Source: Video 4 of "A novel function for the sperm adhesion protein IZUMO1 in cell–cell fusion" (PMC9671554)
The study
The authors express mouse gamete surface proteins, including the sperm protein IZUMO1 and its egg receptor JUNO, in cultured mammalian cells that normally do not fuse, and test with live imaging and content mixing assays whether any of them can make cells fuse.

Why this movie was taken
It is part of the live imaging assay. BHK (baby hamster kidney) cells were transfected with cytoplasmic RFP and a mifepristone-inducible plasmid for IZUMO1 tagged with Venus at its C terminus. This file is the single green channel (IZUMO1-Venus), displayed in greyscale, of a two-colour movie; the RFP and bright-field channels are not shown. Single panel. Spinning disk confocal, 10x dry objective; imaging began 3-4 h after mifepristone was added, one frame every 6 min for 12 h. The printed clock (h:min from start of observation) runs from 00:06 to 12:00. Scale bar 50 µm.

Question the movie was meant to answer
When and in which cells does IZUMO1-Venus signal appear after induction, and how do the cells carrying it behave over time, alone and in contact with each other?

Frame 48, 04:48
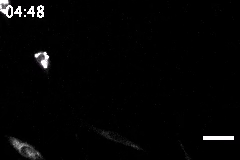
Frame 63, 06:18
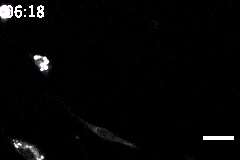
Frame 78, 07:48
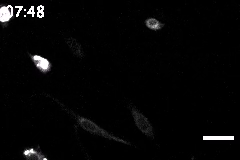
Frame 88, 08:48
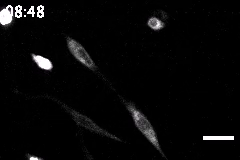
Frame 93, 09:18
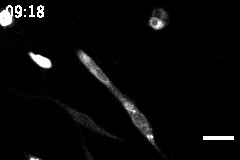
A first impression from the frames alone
IZUMO1 onset may be timed by mitosis: both known sister pairs switch on almost together, about 3.3-4.3 h after division. Seen in this channel: the spindle sisters become detectable at about 07:30 and 07:48, and the recent starters at 10:06-10:12. From the companion bright-field movie as recorded in the notes: their divisions were at about 03:30 and 06:48. Each pair therefore starts within about 20 min of each other after a similar lag, although mifepristone had been present for hours. Established: nuclear envelope breakdown helps plasmid enter the nucleus, and expression after transfection often follows division. Inference: the staggered onset may reflect the time of each cell's last mitosis as well as plasmid dose. This matters for the fusion assay because it would create neighbouring sisters with matched, synchronous fusogen levels. Rivals: inherited equal plasmid load, or chance with only two pairs. Cells with no division seen in the movie also switch on and may have divided earlier.

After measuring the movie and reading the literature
Two sister pairs switched on IZUMO1 together
In one field of transfected hamster cells, both of the producing sister pairs seen being born began making the sperm protein within 12 minutes of each other, 3 to 4 hours after division; this fits the known need of transfected DNA to enter the nucleus at cell division, but the movie cannot test the cause and a third, probable sister pair breaks the pattern.

The deciding tests cannot be run on these files: no plasmid marker, no usable RFP in the mothers, no arrest in the transient assay, one field. The cause is therefore inference.

BHK cells carrying an inducible IZUMO1-Venus plasmid light up at times from about 1 h to past 10 h. The first reader proposed that the last mitosis sets this time.

What is seen holds. One mother cleaves at 3:30, another is two cells at 6:54. Both are dark in every tracked frame. The daughters cross a conservative threshold at 7:30 and 7:42, and at 10:06 and 10:06: lags of 4.0-4.2 and 3.2 h. So 2 of 2 producing pairs with a seen division are synchronous, with sister rise rates similar within 1.5-fold. Random pairing rarely does this (p about 0.0005, post hoc).

The rule is not general. These are 4 of 13 producers; the rest have no division assigned. A compact doublet, probably sisters, starts at 6:24 and 8:18, nearly two hours apart and at least 6.3 and 8.2 h after any division. Of eight divisions with at least 3.8 h follow-up, six gave no clear signal, two of these with borderline late haze no stronger than an empty control box. Whether those cells held plasmid is unknown. A bridged pair at the left edge starts at about 1:06 and 1:24, weak support because one cell is cut by the frame.

The likeliest cause is already known. In HeLa and U2OS, plasmid expression follows mitosis by 2-5 h, comparably in both daughters, with a late minority often in one daughter (PMC8776997). The parent assay induces 4 h after transfection and images 3-4 h later (PMC9187738), so nuclear entry could still be limiting; the source Methods are garbled here. The main rival is equal inherited plasmid acting through GeneSwitch feedback. Two lineages cannot separate them.

The paper reports the spindle division, both sisters expressing at 8:30, and sister fusion ascribed to contact and cell cycle stage. I found no timing of onset against mitosis in what I read. Matched onset might add to sister-sister fusion, but that is untested, and IZUMO1 multinucleation persists in FdUrd-treated doxycycline-inducible cells (Fig. S1D), so recent division is not required for multinucleation.

Next: onset against time since mitosis and induction across whole fields, with arrested and stable-line controls. A sound observation, ordinary explanation.

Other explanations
1. Equal inherited plasmid and shared state, with onset set by dose and time since induction through pSWITCH positive feedback (PMC10670994), no mitotic clock (about 30%). For: explains sister synchrony and spread between lineages. Against: does not predict that both lags fall within 1 h of each other; but two lineages cannot exclude it.
2. Chance (about 5-10%). Against: p about 0.0005 for synchrony, post hoc. The agreement of lag between lineages is n=2 and carries no statistical weight.
3. Focus/shape/detection artefact (under 5%). For: black level is clipped, and one recent sister re-spreads as it lights up. Against: its round sister brightens at the same time and signals rise far above null.
4. Protein passing between sisters. Spindle pair: nuclei about 98 px (roughly 160 um by the scale bar) apart at onset, no green link then, and V6 focal planes at 7:48 show separate bodies; unlikely. Touching recent pair: not excluded.

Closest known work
PMC8776997 (passages opened) is nearest: plasmid RFP only after mitosis, 2-5 h after segregation (median 150 min, n=594), comparable in both daughters; late minority often in one daughter. Same: post-mitotic onset, lag, matched daughters. Left as new: only that two BHK lineages in a mifepristone-induced fusogen assay look the same.
PMC9187738 (passages opened): parent BHK assay; says the bias to labelled-labelled fusion is partly due to frequent fusion of daughter cells. No onset-versus-mitosis timing in the passages read.
PMC10670994 (passages opened): GeneSwitch positive feedback.
PMC10883674 (search entry only): sperm-induced somatic fusion; not about onset.

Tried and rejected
A fixed lag for all producers: contradicted by the compact pair. RFP in the mothers: V3 has only a uniform faint red excess. V2 as an independent test: no division before onset seen. Tracing the 9:36 left starter and the roughly 6:50 low starter to a division: too faint or out of frame. The loosest onset threshold: triggered by late background. FdUrd data as a test of plasmid entry: wrong system, doxycycline-inducible cells. Corrected from my first draft: spindle separation is about 98 px, not 95; six, not two, divisions gave no clear signal; and dividing negatives cannot be called untransfected.

